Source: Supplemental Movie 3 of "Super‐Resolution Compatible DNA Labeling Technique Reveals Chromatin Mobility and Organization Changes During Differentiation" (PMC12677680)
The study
The authors label DNA in living human cells with a far-red fluorescent nucleotide (dCSiRTP), carried in by a synthetic transporter (SNTT1) and built into DNA during replication. They track the labelled chromatin foci in induced pluripotent stem cells (iPSC), neural stem cells (NSC) and neurons; the neurons come from labelled NSCs differentiated for 10 days.

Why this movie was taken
To compare time-lapses with and without 3D image registration, a computation meant to compensate for movement and deformation of the cell. It is calculated from a separate live DNA dye channel and applied to the chromatin channel. Live Airyscan imaging, 5 z-planes, one frame every 5 s; printed clock 0 to 495 s. Left to right: iPSC, NSC, neurons, each as a 'no registration' and 'registration' pair. Top row: labelled foci in grey, with tracks in random colours. Bottom row: overlay of two time points, T0 (cyan) and T100 (magenta); overlap looks whitish. Scale bar 5 µm.

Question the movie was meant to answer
How do the positions and tracks of the labelled foci compare with and without registration in each cell type?

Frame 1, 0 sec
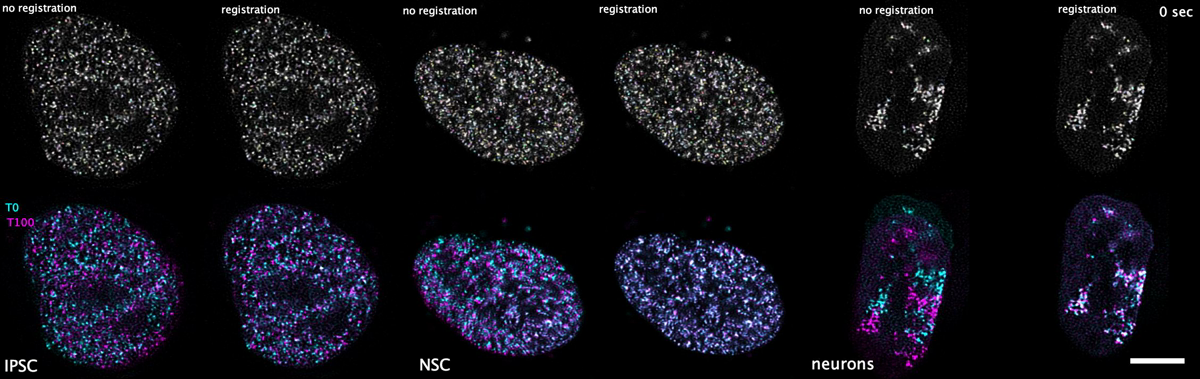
Each nucleus carries DNA that took up dCSiRTP while replicating, so the foci mark stretches of chromatin copied during labelling. Chromatin in living nuclei jiggles locally, constrained by the polymer and its neighbours, while the cytoskeleton can push, turn or deform the whole nucleus. Registration aims to remove that shared motion and leave the local part.

At the start, foci fill the iPSC and NSC nuclei, sparing darker areas that are probably nucleoli. The neuron carries label only in a few patches within an otherwise faint nucleus. Its NSC ancestors were labelled, and divisions before differentiation probably passed labelled and unlabelled chromatids to different daughters, leaving patches that may be single chromosome territories.

Tracks have barely begun, but the fixed overlay already compares the first and last time points. Uncorrected, all three nuclei show mismatched foci; the neuronal nucleus has shifted about 2 µm along its long axis, patches and outline together, as whole-nucleus transport would produce. After registration, NSC and neuronal foci largely coincide, so most of their displacement was shared. The iPSC keeps more unmatched foci, suggesting greater local chromatin mobility, although out-of-plane movement or imperfect correction could also contribute.

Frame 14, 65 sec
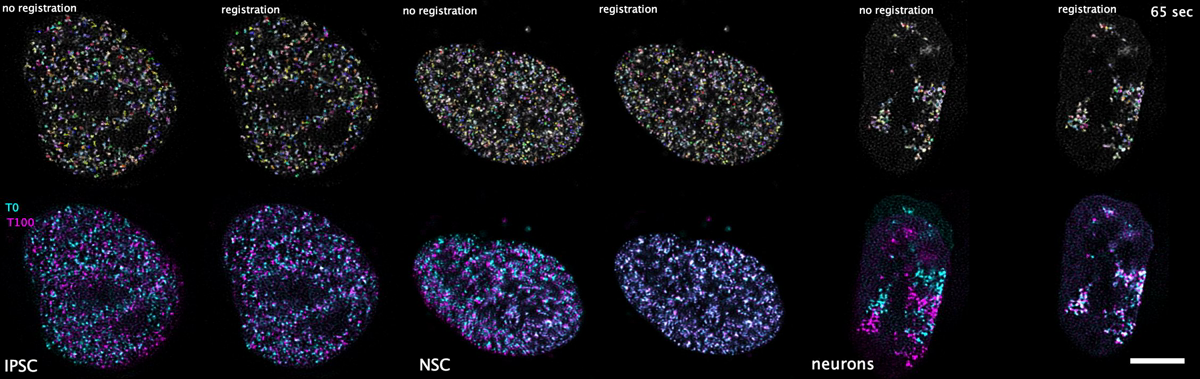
Over the first minute, chromatin in all three cell types explores its surroundings without travelling far. In the iPSC, the growing tracks stay compact, well under a micrometre across, and the focus-poor areas, probably nucleoli, keep their places. That fits DNA segments jostled by thermal and probably ATP-driven forces but held by their own chain, neighbouring chromatin and anchoring sites.

The iPSC tracks look similarly short with and without registration, so much of its early motion is probably local. NSC tracks are also short, though crowded foci make their lengths hard to compare by eye. The neuronal patches keep their arrangement and the uncorrected nucleus stays close to its starting position. Most of the roughly 2 µm displacement in the endpoint overlay must therefore come later, which argues against steady drift from the start. A few foci near one neuronal pole dim in both versions, possibly by leaving the sampled planes, a movement registration cannot fully restore.

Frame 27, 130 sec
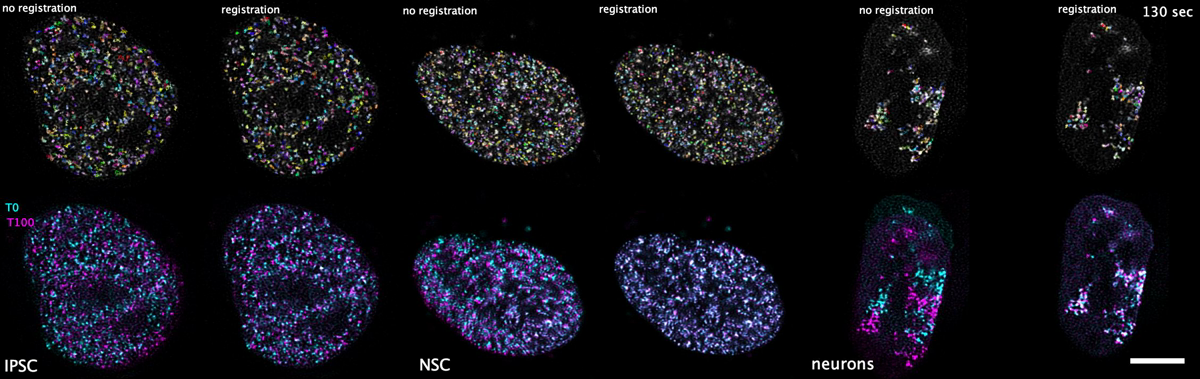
Chromatin in all three cell types keeps sampling the same small neighbourhoods through this second minute. In the iPSC, many tracks have become somewhat longer and more irregular, yet they remain well under a micrometre and the probable nucleoli keep their places. The segments therefore seem to re-explore nearby space rather than migrate, as expected for a tethered, crowded polymer. Tracks look alike with and without registration, so local motion still accounts for much of what the iPSC foci do.

NSC tracks stay more compact, consistent with tighter constraint, though dense labelling could hide differences and focus detection error adds to every track. The neuronal patches hold their arrangement, but their nucleus is beginning to stir: towards the end of this interval it has tilted clockwise by about 2° and shifted by about 0.25 µm, patches together. That is still a small part of the roughly 2 µm in the endpoint overlay. A quiet minute followed by a slow start favours an episodic push on the nucleus, probably cytoskeletal, over steady drift.

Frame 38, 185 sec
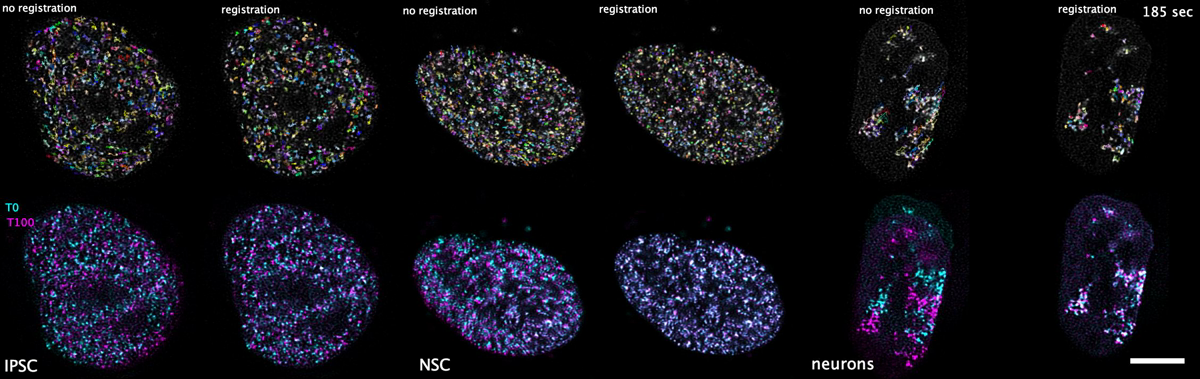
The neuronal nucleus is now moving as a unit. Its uncorrected patches shift together by about 0.7 µm in this interval, fastest between about 130 and 165 s, and their tracks stretch into roughly parallel streaks. Neighbouring segments jostled independently would not line up like this, so the motion is shared. It runs obliquely to the long axis, and with the small earlier start it brings the nucleus about 0.9 µm towards its end-point position, a little under half the way. The registered tracks stay compact and the patches keep their arrangement, so local chromatin motion remains small. In the authors' companion movie of the same field, neighbouring nuclei hardly move meanwhile, so a stage shift is unlikely; a push from this cell's cytoskeleton, or sliding of the cell itself, fits better.

The iPSC nucleus makes its first clear turn, about 2° counterclockwise around 130–155 s, and its uncorrected tracks begin to line up along the left and lower rim. The registered tracks stay short and irregular. The NSC turns by less than 1° and its tracks remain compact.

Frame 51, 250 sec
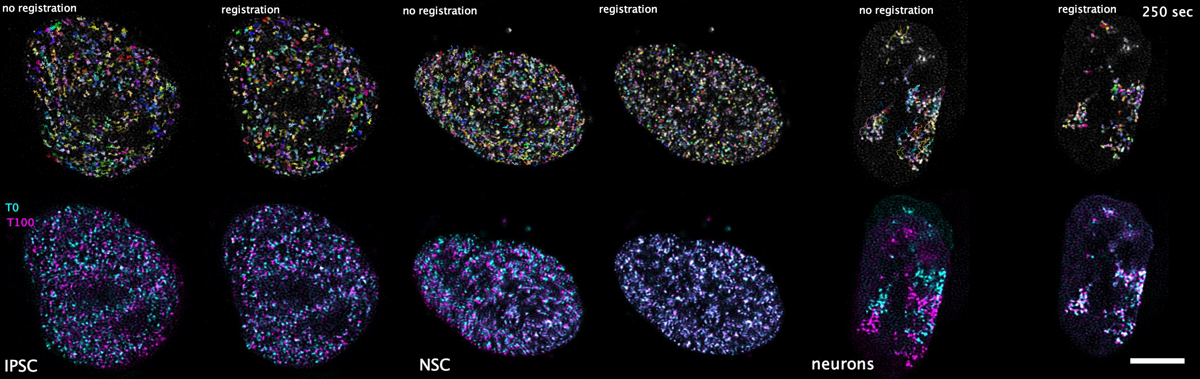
The NSC nucleus has turned as a whole, by about 2.5° counterclockwise since 185 s. Its uncorrected tracks have become longer and more streaked, with neighbours near the nuclear rim lined up along it, while tracks near the centre stay shorter and registered tracks remain compact. Displacement that grows with distance from the centre, with almost no change in shape, means rigid rotation rather than strain or transport, perhaps driven by cytoskeletal forces on the nuclear envelope.

The iPSC nearly pauses after its first small turn, resuming only towards the end of this interval. Its uncorrected tracks keep the alignment they gained along the left and lower rim, and registered tracks are longer but irregular, so local wandering continues beneath the shared motion.

The neuronal nucleus slows to a few nanometres per second until about 230 s, then picks up again, and it tilts back counterclockwise by almost 3°. It has now covered about half of its final shift. A long, thin uncorrected track beside a patch runs along this shared path and has no counterpart after registration, so it probably marks a segment carried by the nucleus rather than an unusually mobile one.

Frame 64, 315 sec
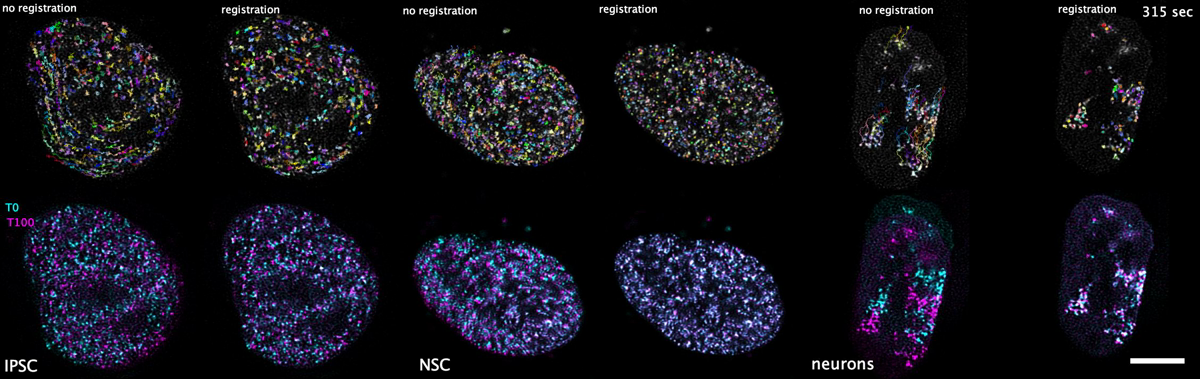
The iPSC nucleus is now turning clearly, by almost 3° counterclockwise in this interval. Its uncorrected tracks have lengthened into nested arcs that follow the left and lower rim, while those in the upper part stay shorter. A rotating body moves most far from its axis, so this gradient points to shared turning about an axis above the nuclear centre, with only slight deformation. In other cells, actomyosin can turn the nucleus (Caco-2 epithelial cells, PMC12387757), as can microtubule motors bound to nuclear-envelope linkers (mouse granule neurons, PMC11310688); either could act here, but neither was imaged. After registration the arcs largely disappear, leaving short, irregular tracks: local wandering continues underneath.

The NSC stops turning at about 280 s and then swings back by about 1°, so its aligned rim arcs are now mostly a record of the earlier rotation. Its registered tracks stay compact. The neuronal nucleus advances steadily by about another 0.6 µm, now almost straight along its axis, its patches moving together. It has covered about three quarters of its shift.

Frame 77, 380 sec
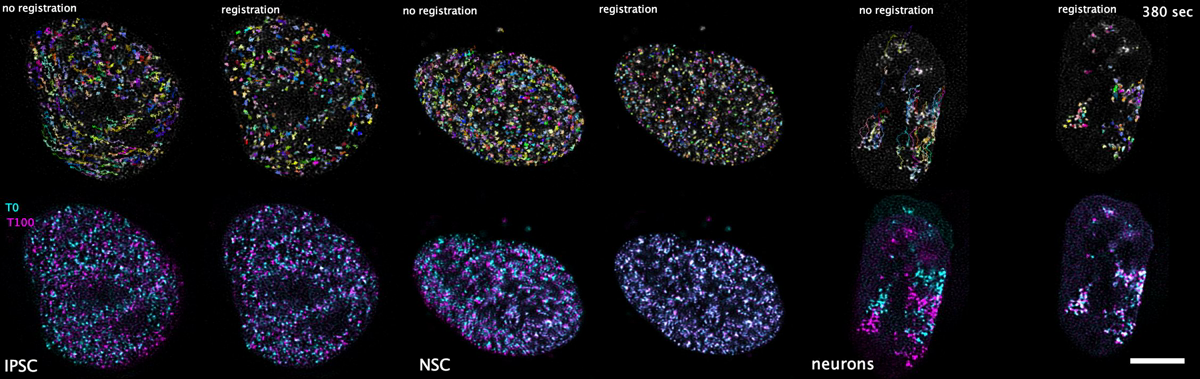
The iPSC nucleus has turned by roughly another 2.5° counterclockwise, mostly before about 355 s, and is then briefly almost still. Uncorrected arcs along the left rim and through the lower third are now long and nested, with shorter tracks above. Some tracks vanish when their focus is lost, so gaps among the arcs do not mean that part of the nucleus has stopped. In the registered nucleus tracks remain short and irregular, and the probable nucleoli hold their places, so most segments are carried with the nucleus rather than travelling through it.

The NSC barely moves, drifting back by about half a degree; the tracks already drawn persist, recording its earlier turn. Its registered tracks stay compact.

The neuronal nucleus slows, adding about 0.3 µm along its axis and starting to tilt clockwise again, its patches still together. Most uncorrected tracks follow this common path. A few loops between patches are wider than the nucleus's own sideways travel and have no counterpart after registration, so linking errors are likelier than mobile segments.

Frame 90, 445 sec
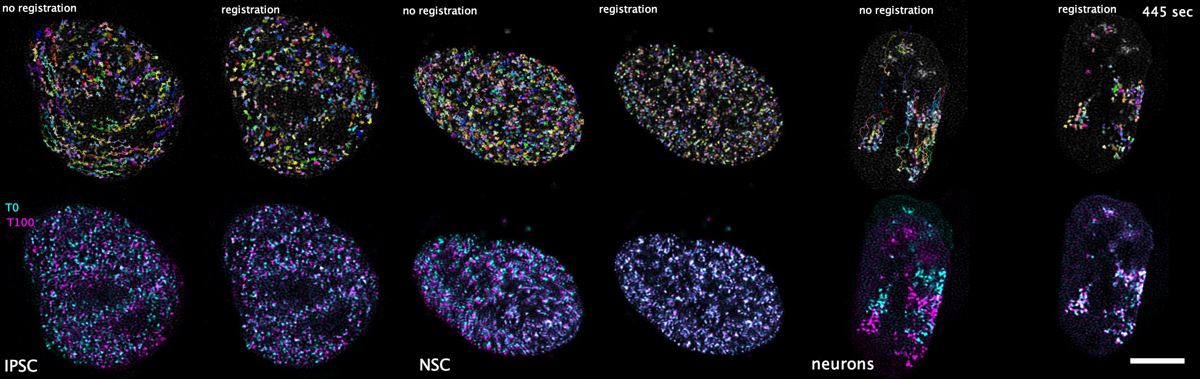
The iPSC nucleus has nearly paused: it rocks by about a degree each way and ends little more than half a degree further round than at 380 s. The long uncorrected arcs along the left rim and through the lower third persist as a record of earlier turning. Once registered, the same chromatin shows only short, irregular tracks that barely grow, and the probable nucleoli keep their places. Such confinement suggests the segments are carried with the nucleus and held locally by their chain and neighbours.

The NSC changes little, drifting about 0.1 µm and back by about half a degree; its registered tracks stay compact.

The neuronal nucleus adds about 0.2 µm and reaches its furthest point, roughly 2.2 µm along its axis, by about 420 s. It then stops advancing but keeps tilting clockwise, by about 2° over the interval, so transport and turning are partly separate motions. The registered patches keep their arrangement. A faint labelled strand reaches from one patch across a sparsely labelled gap, probably chromatin partly within the sampled planes.

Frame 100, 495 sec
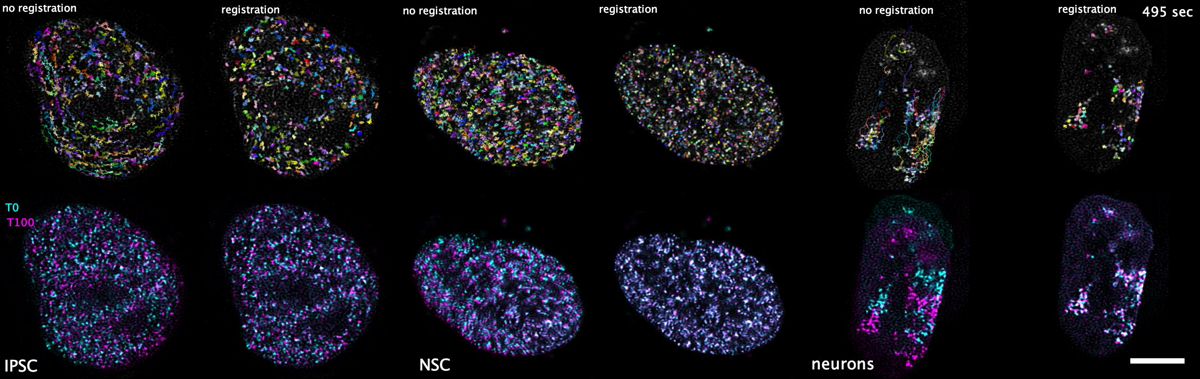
The iPSC nucleus turns again, by about 2° counterclockwise in these last 50 seconds, bringing its total to roughly 11°. The uncorrected arcs along the left and lower rim record it, but some tracks end as foci fade or leave the sampled planes, so visible track growth understates the motion. Registered iPSC tracks stay short and irregular.

The NSC hardly changes. The neuronal nucleus no longer advances along its axis; it slides slightly sideways and tilts about 2° further clockwise, its patches together.

With the last time point reached, the overlays can be read against the tracks. Neuronal transport and tilting, and the NSC's small rotation, were largely shared motions, because registered foci coincide. In the iPSC, registration removes the sweeping arcs and puts local groups of foci back within about 0.1 µm, yet many single foci remain unmatched. Leftover rotation is therefore not the main reason. Greater local mobility fits, and human embryonic stem cells show energy-dependent chromatin movement that fades on differentiation (PMC3570407). Out-of-plane motion and the iPSC's faster loss of label could also contribute; one nucleus per type cannot settle it.

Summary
Replicated DNA that took up dCSiRTP marks chromatin segments that jiggle locally, tethered by their chain and surroundings, while the whole nucleus can be carried or turned. For the first minute, segments in all three nuclei mainly re-explored small neighbourhoods. The neuronal nucleus began to tilt and shift by 130 s, moved fastest at about 130–165 s, slowed until 230 s, and went on to about 2.2 µm along its axis by 420 s before stopping. It rocked by several degrees on the way, and its patches kept their arrangement. The NSC nucleus rotated almost rigidly by about 4°, mostly at 185–280 s, then swung back slightly. The iPSC nucleus turned counterclockwise in bouts, about 2° near 130–155 s, 5° at 250–355 s and 2° after 445 s, with near-pauses between, reaching roughly 11°. Probable nucleoli kept their places in the registered iPSC. In the authors' companion movie of the same cells, nuclei beside the neuron moved much less (about 0.6 µm or less), so stage slippage does not explain its shift. Cytoskeletal forces are likely but were not imaged.

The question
Largely answered for these three nuclei. Without registration, foci mismatch between T0 and T100 in every cell type (bottom row, all frames), and tracks record shared motion: aligned NSC streaks from 250 s, iPSC arcs from 315 s, and long neuronal streaks from 185 s. With registration, tracks become shorter and less aligned. NSC and neuronal foci largely coincide (image correlation about 0.9 and 0.8, from 0.3 and 0.1). In the iPSC, groups of foci return to within about 0.1 µm, but single foci still match poorly (0.3, from 0.2). Correction therefore removes collective displacement and exposes local motion. With shared motion subtracted in the companion movie, small iPSC regions shift about 0.12 µm over 20 s, against 0.03–0.04 µm in the NSC and neuron. Greater iPSC mobility fits, but its label is noisier and fell to about 40% by 495 s, against about 80% in the others. Out-of-plane motion and one nucleus per type also limit the comparison.

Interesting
1. The iPSC nucleus turns in bouts about an axis above its centre, so lower chromatin travels about 1.4 µm and upper chromatin about 0.7 µm. This looks like nearly rigid turning rather than strong internal shear. I am confident of the shared rotation, less so of its cause. Test: map motion in 3D and perturb LINC complexes, actin or microtubule motors.

2. Neuronal label is confined to patches that move together. They may be chromosome territories, or clusters of them, inherited through semiconservative replication and random mitotic segregation, as shown with labelled nucleotides in HeLa cells (PMC3244381). This is plausible but unproven here; selective loss of signal is an alternative. Test: chromosome painting, and following labelled NSCs through successive divisions.

3. A speck outside the NSC nucleus shifts by about 2.4 µm in jerks, mainly near 60–90 s and 240–270 s, with a similar path after registration, so it moves independently of the nucleus. It might be trapped nucleotide in an endosome, labelled mitochondrial DNA or debris. I am fairly sure of the movement, not the identity. Test: co-label endosomes and mitochondria.

